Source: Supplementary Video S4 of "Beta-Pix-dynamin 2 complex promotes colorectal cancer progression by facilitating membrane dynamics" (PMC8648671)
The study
The authors study βPix, an activator of the small GTPase Rac1, and Dynamin 2 (Dyn2), a large GTPase, in cultured human colorectal cancer cells. They knock down, overexpress or mutate these proteins and examine the cell edge, migration and invasion.

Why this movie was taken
It compares cells with and without Dyn2 knockdown, and knockdown cells given extra βPix. The cells are SW480 on Matrigel-coated glass, serum-starved for 12 h and stimulated with EGF (100 ng/ml). Three panels, left to right: control shRNA (shMock) with GFP; Dyn2 shRNA (shDyn2 #1) with GFP; shDyn2 #1 with βPix-GFP. The green labels name the expressed construct. The greyscale signal is most likely LifeAct-RFP, which marks F-actin, as the text describes; the movie itself does not label the channel. Widefield microscope, 60x oil objective. Each panel has its own clock, from 0 to about 34 min; the exact time of EGF addition is not given. Scale bars 20 µm.

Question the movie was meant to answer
How does the cell edge behave over time under EGF in each of the three conditions, and do they differ?

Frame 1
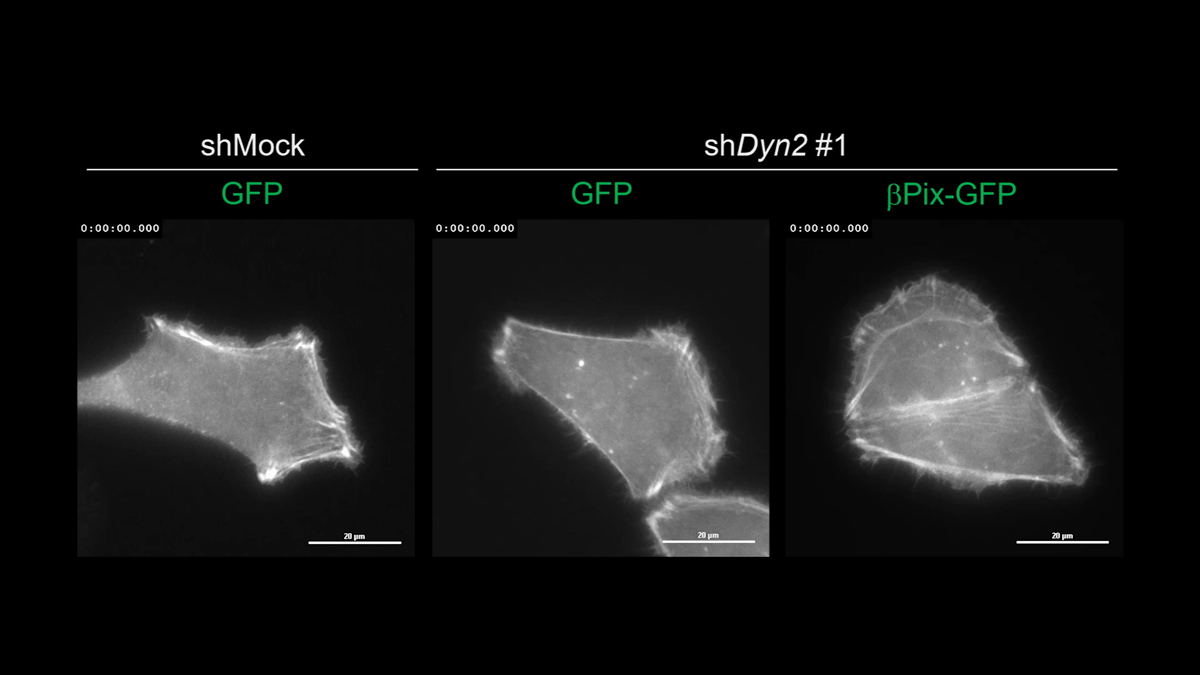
These SW480 colorectal cancer cells move by building actin at their margins. In other cells, EGF receptor signalling activates Rac1, partly through exchange factors such as βPix, and Rac1 drives WAVE and Arp2/3 to assemble the branched actin that pushes out lamellipodia and ruffles. Dyn2 pinches off endocytic vesicles and also binds actin regulators, so losing it could blunt protrusion by altering receptor or Rac1 trafficking, or actin itself. The movie tests whether the EGF-driven edge depends on Dyn2, and whether extra βPix can compensate.

At time zero the probable LifeAct signal shows largely contractile, anchored cells. The control cell hangs between actin-rich corners, probably adhesion sites, with thick bundles along its concave edges and only a narrow, spiky fringe beyond them. The Dyn2-knockdown cell looks broadly similar: smooth, cable-lined sides, one margin with a spiky fringe, and a few actin-bright puncta inside, possibly endocytic or vesicle-associated. In the βPix-GFP panel, what look like two apposed knockdown cells include one with a broad, convex lamella ahead of an actin arc, so this edge already differs at the start. With so few cells, that could be βPix or ordinary variation, and the EGF timing is unknown; each edge is best judged against its own starting state.

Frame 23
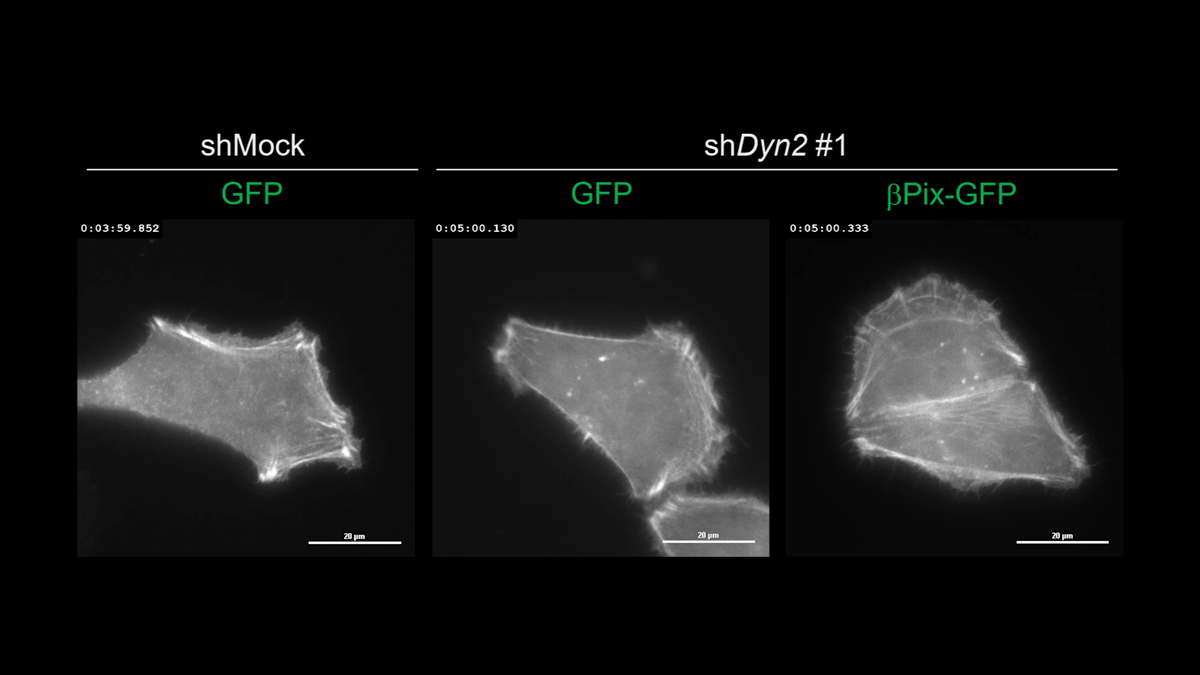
None of the three conditions shows a large burst of protrusion in these first 4-5 minutes; the cells mostly hold shape while turning over actin at their margins. The control cell keeps its thick edge bundles and bright corners, so contractile tension still seems balanced by adhesion. The Dyn2-knockdown cell's spikes extend and vanish without the margin advancing, so losing Dyn2 has not stopped local actin assembly. In the βPix-GFP panel, the broad lamella reorganises and an extra transverse arc appears behind its front, which barely moves. Probably new actin is swept back and bundled by myosin as fast as it is added.

The brightest punctum in the knockdown cell persists and drifts roughly 4-5 µm toward the spiky margin, fastest early on. It could be an actin-coated vesicle, though this signal cannot identify it. EGF in other cells often triggers ruffling within minutes, so its absence may reflect when EGF was added.

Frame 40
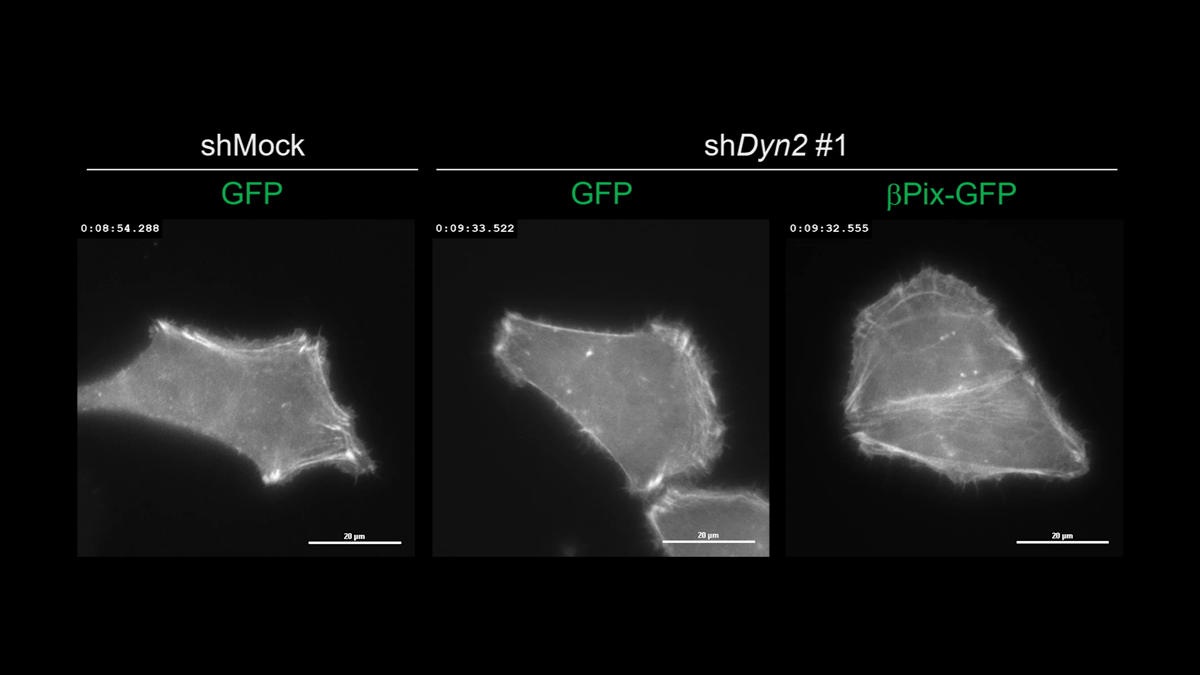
The cells remain in near balance between edge assembly and contraction, and by about 9 minutes protrusion is local and small. The control cell pushes out a spiky process from one actin-rich corner, about 2 µm, mostly by 6 minutes, while its neighbouring concave cables hold. The corner's adhesions probably give new actin something to push against. Each panel then misses its one-minute rhythm once, resuming at 8:54 in the control and about 9:33 in the others with the field shifted by about 1 µm. EGF was probably added in that pause, which would make everything before it, this process included, starved baseline.

The Dyn2-knockdown cell keeps remodelling its broad fringe without advance, and a bright spot on its opposite edge flickers but persists. In the βPix-GFP panel, the lamella's tip stays put. The front arc sharpens and slides slightly rearward while the rear arc dims, suggesting turnover of contractile actin under slow retrograde flow.

The knockdown cell's bright punctum now moves back about 2 µm from the spiky margin, about half of it across the pause, so my earlier hint of directed travel is weakened.

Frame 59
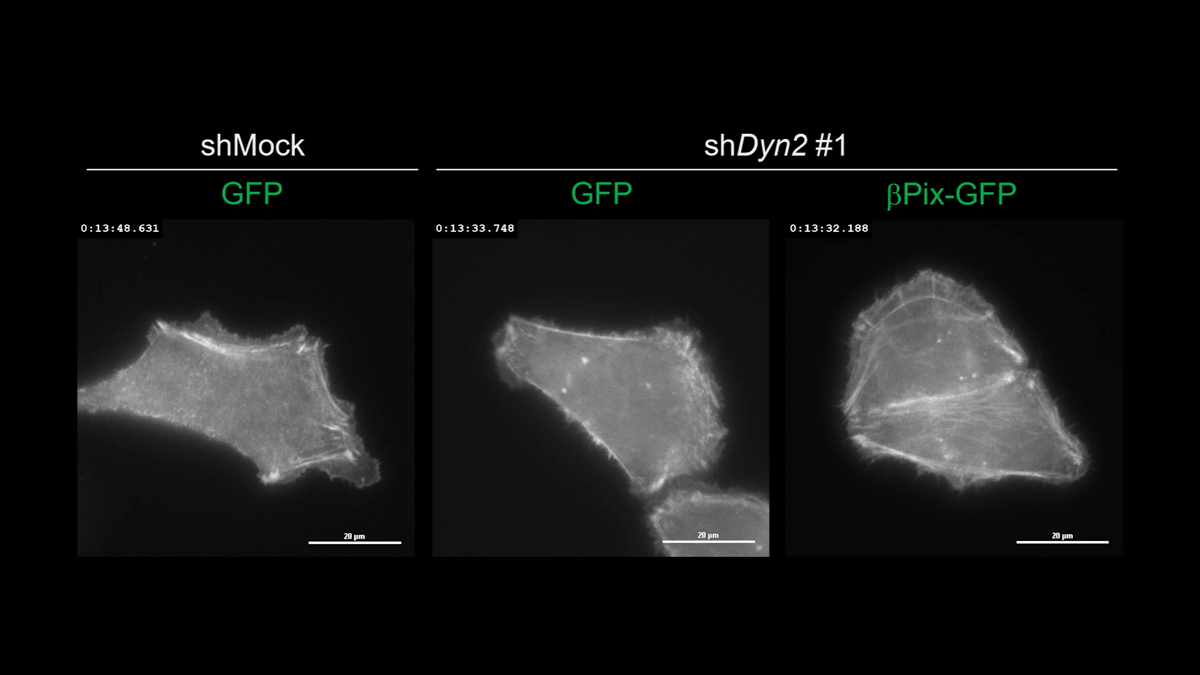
The control cell has switched from a quiet, cable-bound edge to building thin actin sheets at several sites, within minutes of the pause. The process at one corner broadens into a flat, ragged lobe. By 10:49 a second sheet appears beside the opposite corner, and its tip gains about 2.5 µm by 13:48. Smaller ones follow at the other corner and along the adjoining side. The thick bundles barely move, so protrusion proceeds outside an intact contractile frame, as in gastric carcinoma cells, where EGF raises ruffles and lamellae within about 5 minutes while stress fibres persist (PMC3459943). Such dim sheets suggest branched-actin lamellipodia, probably Rac1-driven, though Rac1 is not measured here.

The Dyn2-knockdown cell reacts almost as soon, but differently: between 10:33 and 11:33 its long marginal bundles break up into a finer meshwork, and low, ragged sheets of about 2 µm appear at its narrow pole and margin. Its area does not rise, and the concave edge draws in slightly. It probably senses EGF but does not yet turn actin turnover into net spreading.

In the βPix-GFP panel, the front arc becomes more continuous and slides back about 0.5 µm while the tip holds. The conditions begin to diverge here, but on very few cells.

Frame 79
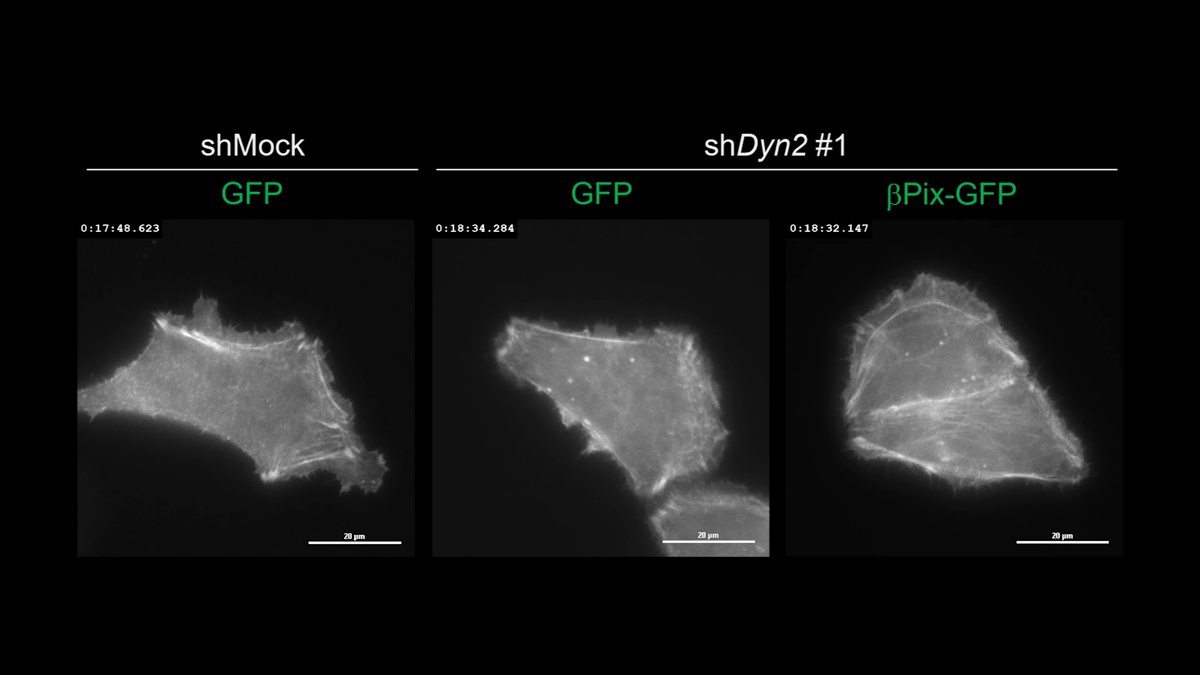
The control cell keeps feeding actin into its protrusions, while the Dyn2-knockdown cell now starts protruding too, so the contrast is one of degree and timing. In the control, the sheet beyond the cable-lined side elongates about 3 µm into a narrow lobe at a fairly steady 0.8 µm/min, and a smaller one appears beside it. The opposite corner's lobe gains only a micron or two while its rim is repeatedly remodelled, so extension and withdrawal nearly balance there. The thick bundles still hold.

The knockdown cell is smallest at about 15:30, having drawn in its concave edge and narrow pole slightly. From about 16 minutes that concave edge, opposite the fringe, puts out ragged, spiky projections reaching about 3 µm, and a small sheet appears beyond the other cable by 18:34. Protrusion is thus delayed by several minutes rather than absent; residual Dyn2 or Dyn2-independent Rac1 or Cdc42 activity could explain it.

In the βPix-GFP panel, the lamella's front becomes more ragged without advancing, while its arc slides rearward almost 1 µm and the old rear arc all but disappears. Contractile actin is being renewed behind a stationary edge, giving no sign yet of rescue.

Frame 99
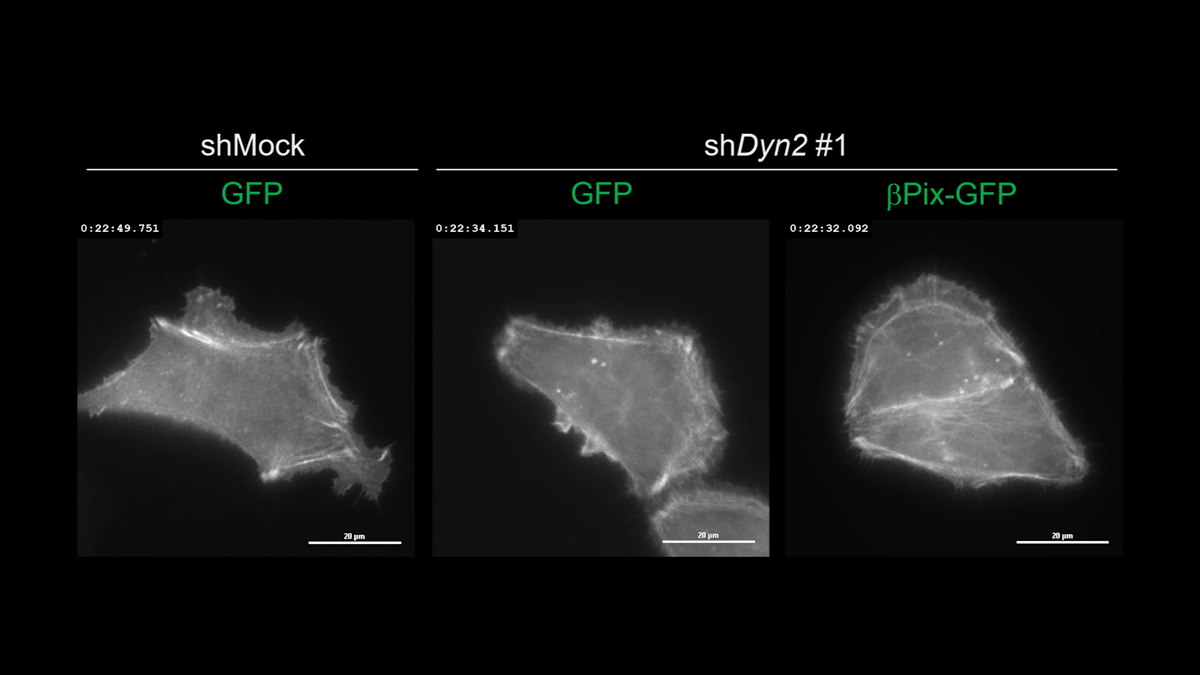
Over these 4-5 minutes the control cell turns its narrow lobe into a proper lamellipodium. The sheet beyond the cable roughly doubles in width to about 10 µm while its tip advances about 2 µm, so actin assembly is now spreading sideways along the edge. The opposite corner's lobe becomes forked and ragged with little net gain, and the main cable stays in place.

The Dyn2-knockdown cell gathers its spiky projections into two short, actin-rich lobes and carries that part of the concave edge outward by about 1 µm on average. The small sheet beyond its cable persists but stays narrow. The cell now gains area at nearly the control's rate, but in shallow protrusions spread around its edge rather than one deep sheet. A second punctum also approaches the brightest one, closing from about 10 to 2 µm, mostly between 20:34 and 21:34. That speed suggests motor- or actin-driven vesicle transport, despite the knockdown.

In the βPix-GFP panel, the lamella's ragged front fills into a more even rim, which widens only because the continuous arc behind it slides back about 0.4 µm. The tip does not advance, so rescue remains unproven.

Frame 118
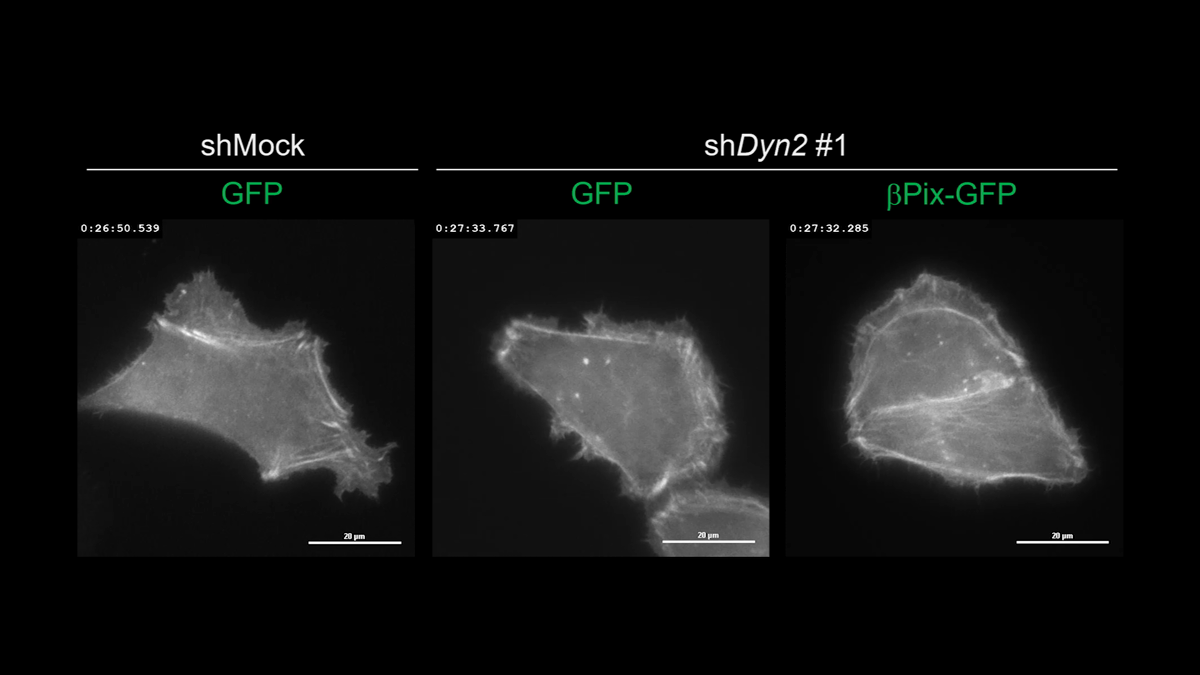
The control cell is now converting local actin assembly into real gain of area, with both lamellipodia spreading. The sheet beyond the cable pushes its tip out about 3 µm, and its base then widens along the edge to nearly 20 µm. Its rim stays spiky, suggesting bundled filaments within a branched network. The opposite corner's forked lobe fills into a fan, while the far tapered end loses its spikes and begins to narrow. The cable thins and splits slightly, perhaps as local tension eases.

The Dyn2-knockdown cell also spreads. Its concave margin fills in around and between the two lobes and moves out by almost another micron on average, with a serrated rim, while several low sheets of a few µm, up to about 6 µm at one point, form beyond its cable. It initiates protrusions at more sites than the control, but none grows as deep. The two puncta separate again to about 4-5 µm, so their approach was not lasting fusion.

The βPix-GFP lamella holds its tip while its arc retreats about 1 µm, making the rim slightly wider. A loop of actin brightens at the cell-cell boundary, possibly a ruffle or macropinosome. Rescue remains unproven.

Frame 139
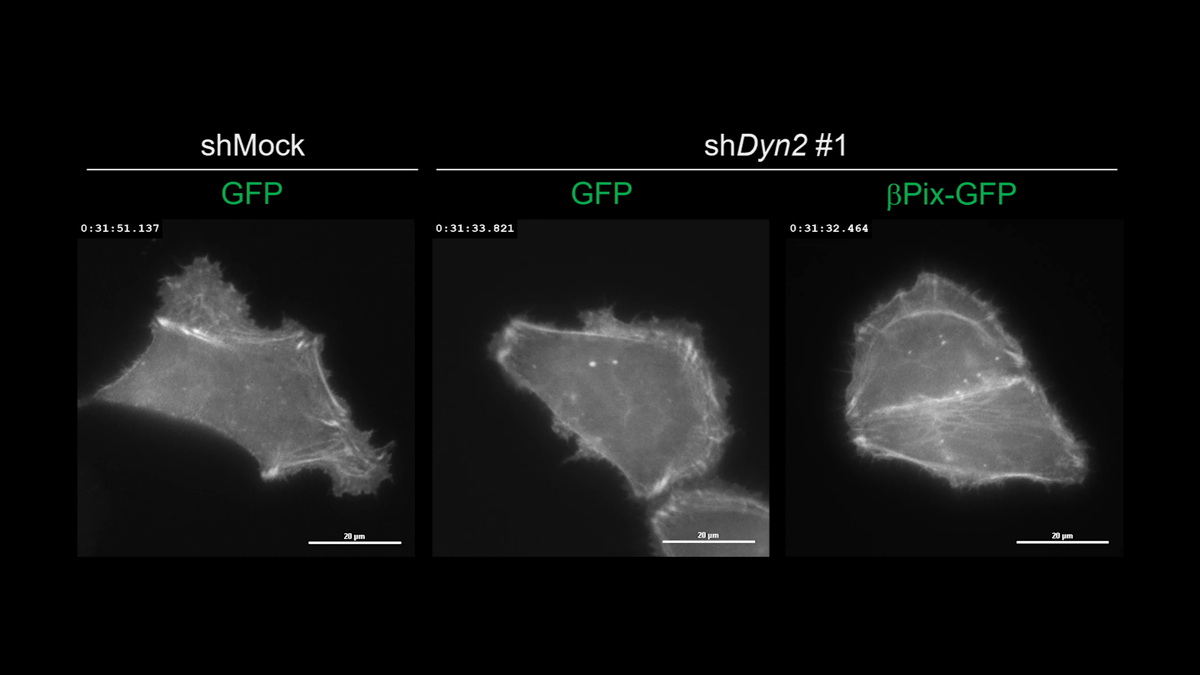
The control cell now grows its main lamellipodium forward and draws in its tapered end, a first hint of front-rear polarity. The sheet beyond the cable gains about 2.5 µm at its tip and broadens distally, while actin spots come and go near its rim and a fine meshwork fills its interior, fitting continued assembly and turnover. The far tapered end thins by about a third, probably because contraction is outcompeting adhesion there. At the opposite corner, the lobe fills its notch with almost no extension.

The Dyn2-knockdown cell loses the low sheet at one end of its cable, while the one further along reaches about 7 µm at its spiky peak near 28:30-30:30 before dropping back slightly. The concave margin holds its gain and the broad fringe edges outward by about half a micron. Protrusion therefore continues on several sides, but the knockdown cell does not concentrate it into one deep sheet. The brightest puncta remain separate.

In the βPix-GFP panel, the boundary loop shrinks from about 29:30, leaving puncta that fit a resolving ruffle or macropinosome but do not identify it. The lamella keeps its broad rim, with a radial bundle now clearer between rim and arc; the arc slides back about another half micron and the tip does not advance. This is a maintained broad edge, not demonstrated rescue.

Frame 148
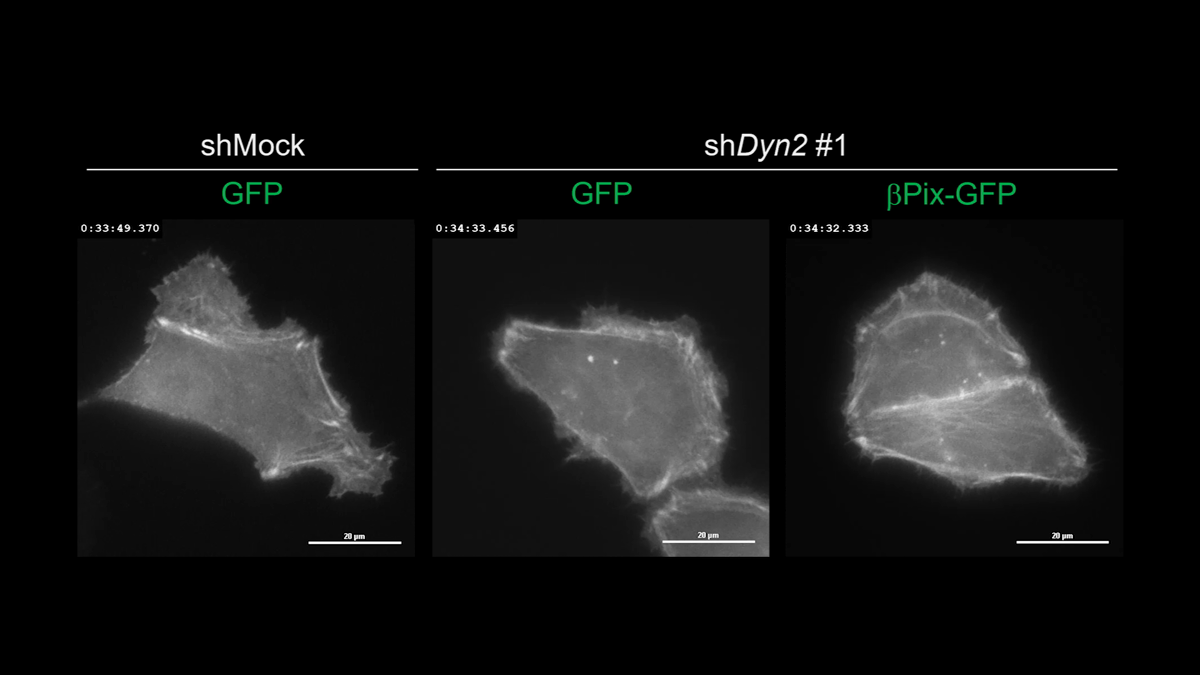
The control cell is now widening its main lamellipodium more than lengthening it. One flank moves out about 1.5 µm while the tip gains about 1 µm, and the opposite corner's lobe reshapes with little net advance. The tapered end keeps narrowing, from about 6.5 to 4.5 µm near the edge of view, so what the front gains is now nearly offset by loss at the far end. That strengthens the hint of polarity, although the cables and cell body have not moved, so it is not yet migration.

The Dyn2-knockdown cell joins its low sheets beyond the cable into a nearly continuous fringe, about 25 µm long and 3-5 µm deep. The gaps fill first, then the rim at the adjoining corner smooths and moves out about 1 µm, suggesting more coordinated assembly. The lobed margin across the cell creeps out slightly. By now its area is about 10% above its start, against nearly 20% for the control's visible part, but spread around the perimeter. The bright puncta stay separate.

The βPix-GFP lamella fills its rim more evenly ahead of a persistent arc, again without advancing, probably because assembly balances retrograde flow. Its broad edge was present from the start, so these few cells fit a βPix effect on lamella organisation but cannot establish rescue.

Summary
These SW480 cells shape their edge by adding actin at the margin while contractile bundles and adhesions hold the cell in place. In other cells, EGF drives such assembly through Rac1 and Arp2/3; here the probable LifeAct signal reports only F-actin. For about 8 minutes all three conditions remodelled their edges in place. Recording then paused in every panel, with a field shift, probably for EGF addition. Within minutes the control cell made thin sheets at two corners. One grew from a narrow lobe at 17:48 into a lamellipodium reaching roughly 17 µm beyond its actin cable by 33:49, while the cable held and the far tapered end narrowed; its visible area rose nearly 20%. The Dyn2-knockdown cell quickly broke its marginal bundles into a meshwork but did not spread until about 16 minutes. It then advanced on several sides, including its concave edge and a fringe 3-5 µm deep by 34:33, gaining about 10%. The knockdown cell with βPix-GFP had a broad lamella from the start. A new transverse arc slid rearward almost 4 µm in 30 minutes as the old one faded, while the edge and the area stayed constant, probably because retrograde flow balanced assembly.

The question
The movie answers this partly. The edges do differ: the control builds deep, spreading lamellipodia promptly (17:48, 26:50, 33:49), whereas the Dyn2-knockdown cell protrudes later, at more sites and less deeply (18:34, 27:33, 34:33). It still gains more than half as much relative area, so in these cells Dyn2 loss delays and disperses protrusion rather than blocking it. This fits Dyn2 supporting deep, focused expansion more than initiation; in U2-OS cells, Dyn2 organises lamellipodial actin independently of its endocytic role (PMC3978067). The βPix-GFP cell maintains a broad, actin-rimmed lamella, unlike knockdown alone, but it was already there at 0:00 and its tip does not advance by 34:32. That is compatible with βPix restoring lamella organisation, but it does not show recovery of EGF-driven advance. Each condition shows only one or two cells, the EGF time is inferred, and there is no βPix-GFP in control cells.

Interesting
First, the control cell's main lamellipodium grows outside a thick actin cable that scarcely moves from 8:54 to 33:49. Protrusion may be mechanically separated from the contractile frame, with new adhesions forming ahead of it. I am confident of the geometry, less of the cause; imaging paxillin and myosin II, with mild myosin inhibition, would test it.

Second, the βPix-GFP lamella's arc slides back at about 0.13 µm/min behind a stationary tip, both before and after the probable EGF addition. In U2-OS cells, Dyn2 depletion speeds lamellar retrograde flow about 1.5-fold (PMC3978067), so flow may consume the actin that would push the edge. I am confident of the movement, not of its cause; measuring arc speed in many control, knockdown and βPix cells would test it.

Third, bright actin puncta remain throughout in the Dyn2-knockdown cell; two approached to about 2 µm by 22:34 and then separated. An actin loop also forms between the two βPix-GFP cells near 27:32 and shrinks from about 29:30. They could be actin-coated endosomes and a ruffle or macropinosome. The events are clear, their identity is not; clathrin and EEA1 markers and dextran uptake would distinguish them.

